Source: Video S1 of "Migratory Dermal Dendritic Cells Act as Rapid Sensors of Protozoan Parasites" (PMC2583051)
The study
The authors use intravital two-photon microscopy in the ear skin of living, anaesthetised mice to film how dendritic cells of the epidermis (Langerhans cells) and of the dermis behave in undisturbed skin, and how they respond to danger signals and to injected Leishmania major parasites.

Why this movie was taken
It is part of the basic description of untreated, non-inflamed skin, before any challenge, and covers the epidermal population. The mice are CD11c-YFP (C57BL/6 background), in which dendritic cells carry cytoplasmic YFP (yellow); at this depth the yellow cells are Langerhans cells, which bear branched processes called dendrites. Surrounding keratinocytes are not labelled. Blue is the second harmonic signal from extracellular matrix, which lies mainly in the dermis below. Single panel; each frame is a maximum projection of a 21 µm stack, 30 s apart, for 15 min (clock printed as hh:mm:ss). A white scale bar is shown at lower left, but its length is not stated.

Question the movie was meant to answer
What do the cell bodies and the dendrites of Langerhans cells do over time in resting epidermis?

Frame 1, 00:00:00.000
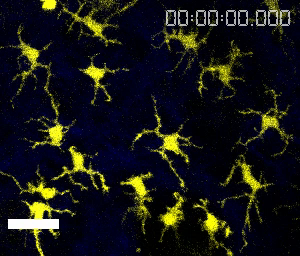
Langerhans cells form a spaced, sessile-looking network in this resting epidermis, each sending branched dendrites between keratinocytes, which are unlabelled and so fill the dark gaps. Cytoplasmic YFP shows about sixteen cells, most with a compact body and several processes that fork and taper. The very weak second harmonic signal fits a plane above the collagen-rich dermis.

From other work, Langerhans cells adhere to keratinocytes partly through E-cadherin and use their dendrites to survey for antigen. After a danger signal they can loosen these contacts, leave the epidermis and carry antigen to the draining lymph node. This recording asks what they do beforehand: whether bodies crawl or stay put, and whether dendrites extend, retract or hold their shape.

The network now looks like undisturbed skin: bodies are mostly well separated, and dendrites spread into the territory between them. Arbors vary, from long, sparse branches to short, stubby ones, and some processes are probably foreshortened by the projection. One long dendrite from an upper-left cell reaches the neighbour below, but overlap in projection could mimic contact. Nearly all cells are dendritic rather than rounded, which argues against widespread mobilisation, though a single frame cannot show whether anything is moving.

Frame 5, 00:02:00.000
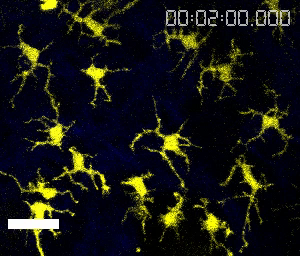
The Langerhans cells are holding their positions: over two minutes no body visibly crawls, and each cell keeps its main branches and its spacing from neighbours. Even the fine forks of the cell just above the bottom-left pair persist, so these arbors are probably held by a stable cytoskeleton and by adhesion to keratinocytes. Two minutes is too short to rule out slow migration.

The dendrite ends are not all static. The central cell's right lower dendrite advances by roughly a third of a body width, mostly within the first minute or so, while the body and the base of that dendrite stay put. Its lower-left branch and the end of its curved dendrite gain slightly. Local actin-driven extension is a likely cause, though cytoplasm filling a thin tip that was already there, or a small tilt in depth lost in the projection, could look the same. Most other tips change too little to separate from noise.

The long dendrite reaching from the upper-left cell to its neighbour also persists, so that apparent meeting is not fleeting, although real contact remains unproven.

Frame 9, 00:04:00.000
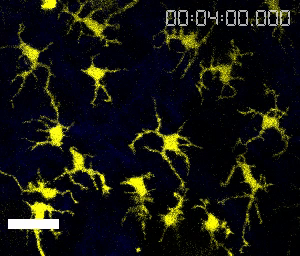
The Langerhans cells remain anchored. After four minutes their bodies and main branches hold the same places relative to neighbours, and even the cell with the downward, many-pronged arbor in the lower left keeps the course of each prong.

Some distal ends are still growing. The central cell's right lower dendrite has now gained about two thirds of a body width since the start, and its lower-left branch keeps creeping outward. Such steady gain on a fixed shaft suggests local actin-driven extension into the space between keratinocytes, probably to sample it. On the compact cell above and left of the central one, a faint twig becomes clearer beside the top of its forked lower dendrites, and a weak trace starts to appear between their two feet. The second harmonic signal has dropped by about a third, so the imaged slab may be drifting slightly away from the dermis; a small depth change could therefore make thin ends look longer.

Two thin processes beneath one of the upper-right cells form a faint, nearly closed loop, as they did at the start, so this is a standing shape and not a new meeting. The central cell's long lower dendrite ends beside the upward process of the cell below, but contact cannot be told from overlap in projection.

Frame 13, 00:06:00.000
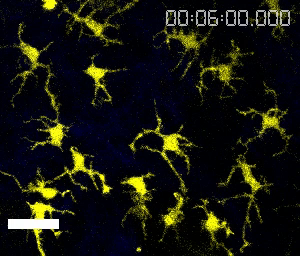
The Langerhans cells stay anchored through six minutes: no body crawls, and the main branches still follow the courses they had at the start, including the hooked dendrite of the central cell and the knob-ended prong of the lower-left cell. Because the fixed shape extends well out along the arbors, adhesion to keratinocytes and a stable cytoskeleton probably hold the dendrites as well as the bodies.

On these fixed shafts, some ends lengthen while others shorten. The central cell's lower-left branch gains a little more, mainly between 4:30 and 5:30, and the elongated right-hand cell's sideways dendrite reaches slightly farther and starts to show a faint upturned tip. In the same minutes the compact cell's left process begins to shorten, while the fine twigs on its forked lower dendrites strengthen. Opposite changes on one cell fit local remodelling better than a uniform shift in depth, although a tilt could still contribute.

The thin loop beneath the upper-right cell is still faintly continuous, and the central cell's long lower dendrite still ends beside the upward process of the cell below. Both arrangements are holding, though projection leaves contact unproven.

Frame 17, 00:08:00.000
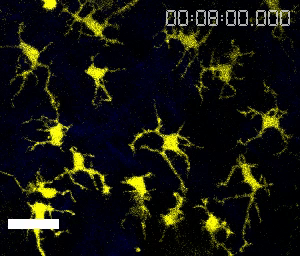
The Langerhans cells remain anchored at eight minutes: bodies and main branches keep their spacing and courses.

The fine ends differ in what they do. The compact cell's left process finishes shortening by about 7:00, a loss of nearly a third of a body width since the start, and then stays short. The same cell's twigs remain: a faint line now links the feet of its two lower dendrites. Retraction of one process beside persistence of others suggests each dendrite is controlled locally. The central cell's two lengthened lower ends hold their gains, as does the elongated right-hand cell's sideways dendrite, which could mean that tips are stabilised once extended, perhaps by adhesion. The central cell's side process facing the right-hand cells looks longest around 6:30 but has lost that faint end by 8:00, so it shows no lasting reach.

The thin strand between the right-hand cell's lower dendrite and the elongated cell below fades over the interval. A fine tip may have retracted, or it may have slipped below detection, since cytoplasmic YFP is scarce in such narrow processes. The loop beneath the upper-right cell keeps its shape, consistent with a persistent fine process.

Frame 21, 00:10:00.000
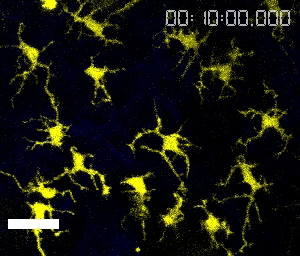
The Langerhans cells remain anchored at ten minutes. Their bodies and main branches keep the same spacing and courses.

Fine endings vary while their parent shafts hold. The elongated cell on the right keeps a faint upturned tip on its sideways dendrite, which has stayed out in the same place since about six minutes, so it reads as a standing end more than a moving probe, although it lies near the detection limit. The right-hand cell's lower dendrite again shows a thin strand running toward that elongated cell from 8:30 onward, dimmer at 10:00. Its return weakens my earlier suggestion of retraction and favours a thin process holding too little YFP to be seen in every frame. The central cell's side process does not regain its brief reach, while its lengthened lower ends stay where they were. A very faint twig is starting to show between its two lower dendrites, possibly a new branch.

Over this period, the cells probably cover their territories with largely fixed arbors rather than by sweeping their dendrites between keratinocytes.

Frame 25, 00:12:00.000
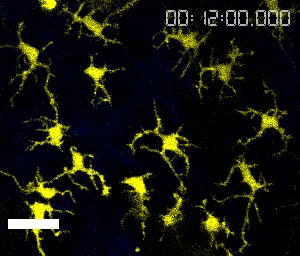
The Langerhans cells remain anchored through twelve minutes: bodies and main branches keep their places. Adhesion to keratinocytes and a stable cytoskeleton remain the likeliest explanation for shape held this far along the arbors.

The clearest fine change is on the cell below the central one, whose small side loop fades by 11:30. This cell has also been dimming and narrowing since the start, far more than its neighbours, so the loop may have been withdrawn or the whole cell may be tilting out of the imaged slab. The strand from the right-hand cell's lower dendrite toward the elongated cell flickers, strong at 10:30 and weak by 12:00. A thin hooked process on one upper-right cell looks brighter at 12:00, but it has kept the same form since the first frame, so this is visibility and not growth. The upturned tip on the elongated cell's sideways dendrite stays in place, faint in single frames. The compact cell's fine twigs also persist, including the link between the feet of its lower dendrites.

No cell shows the progressive dendrite withdrawal and rounding that might suggest mobilisation.

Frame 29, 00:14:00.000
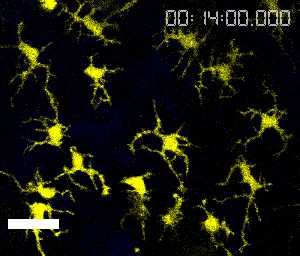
The Langerhans cells remain anchored at fourteen minutes, with bodies and main branches still in their original arrangement, so whatever fixes them in the epidermis has held for nearly the whole recording.

The clearest fine change is on the central cell, where the short, curved twig between its two lower dendrites, barely visible since about eight minutes, strengthens from 12:30 and is a distinct arc by 14:00. The twig brightens by more than half while its parent shaft keeps the same brightness, so a general change in focus is a poor explanation. This may be local actin-driven branch growth, or YFP entering a process that was already there. The link between the feet of the compact cell's lower dendrites also grows more distinct, so twig formation is probably not limited to one cell.

The thin hook on the upper-right cell varies in brightness but stays in place with the same form, which suggests a persistent fine process near the detection limit.

The arbors show no coordinated retraction, consistent with cells still in their resting state.

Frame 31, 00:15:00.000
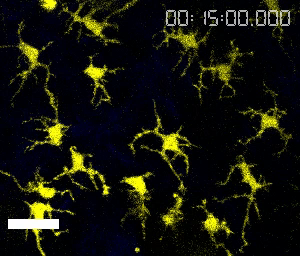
The Langerhans cells end the recording as they began, sessile and dendritic: over fifteen minutes no body has crawled, and the main branches keep their courses and territories. This fits a resting surveillance network held in place, probably by keratinocyte adhesion and a stable cytoskeleton, with antigen sampled through standing dendrites rather than by patrolling.

In the last minute, the curved twig between the central cell's two lower dendrites persists, as does the fine link between the compact cell's lower dendrites, which was absent at the start. These are the best candidates for new branches, although YFP filling existing processes remains possible. The central cell's lengthened lower ends also remain, so remodelling here adds or trims small parts of a stable arbor. The thin hook and the loop in the upper right keep the form they had at the start, which marks them as standing processes near the detection limit.

Fifteen minutes cannot exclude very slow migration or rare remodelling, and cytoplasmic YFP cannot reveal antigen uptake or molecular contacts. The second harmonic signal has fallen by more than half, so a slight depth drift may add to the faintest changes. Still, no cell rounds up and withdraws its arbor as mobilisation might require.

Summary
Langerhans cells form a spaced network in resting epidermis, with dendrites threaded between unlabelled keratinocytes. In other work they adhere to keratinocytes partly through E-cadherin, which falls when they are activated (PMC6077183), and sample antigen through these processes. From 0:00 to 15:00 no body crawls and the cells keep their neighbours; the field as a whole drifts only very slightly and slowly. Main shafts keep their courses, probably through adhesion and a stable cytoskeleton.

Fine ends do remodel. The central cell's right lower dendrite lengthens by about two thirds of a body width, nearly all by 4:00, and its lower-left branch gains a little under half a body width by about 6:00; both gains last to 15:00. The elongated right-hand cell's sideways dendrite reaches slightly farther by about 6:00 and stays. The compact cell above and left of the central one loses nearly a third of a body width from its left process by about 7:00, while fine twigs appear on its forked lower dendrites and persist. A curved twig emerges between the central cell's lower dendrites, faint from about 8:00 and distinct by 14:00. No arbor withdraws as a whole, so nothing suggests widespread mobilisation.

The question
In resting epidermis, Langerhans cell bodies stay put and their main dendrites hold their shape, while some tips lengthen, others shorten and a few fine twigs appear. The movie answers clearly for bodies over 15 minutes: 0:00, 8:00 and 15:00 show the same arrangement. In other work, these cells in the same kind of reporter mouse were also non-motile over four hours (PMC3933627). It answers partly for dendrites. Lasting gains and losses are present, but repeated extension and retraction of one dendrite is not clearly seen here. The second harmonic signal falls by more than half while most cells keep their YFP, so a slow depth drift may contribute; opposite changes on one cell, and twigs that brighten on steady shafts, argue that it is not the whole explanation.

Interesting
1. Tips that lengthen and then hold. The central cell's lower dendrites gain length by about 6:00 and keep it, and new twigs persist once visible, which could mean probes stabilised by adhesion. Moderate confidence. Image F-actin and a membrane label in the same cells with finer depth sampling, and see whether actin inhibition stops growth.

2. A body that reshapes without crawling. The cell below and left of the central one broadens gradually at its upper end over the whole recording while its lower part thins, with almost no loss of total YFP. Cytoplasm may shift within an anchored cell, or the cell may tilt. The cell below the central one differs: it loses about a third of its YFP signal, which fits tilting out of the imaged slab but could be a real change. Low to moderate confidence. Reconstruct both volumes in three dimensions with a nuclear marker.

3. Lasting dendrite meetings. The upper-left cell's long dendrite reaches its neighbour throughout, and the central cell's lower dendrite stays beside the process below from 4:00. These could be contacts that help set territories. Persistence is fairly sure; contact is not. Use multicolour labelling with electron microscopy, then ablate one partner and watch whether the other's dendrite grows into the space.

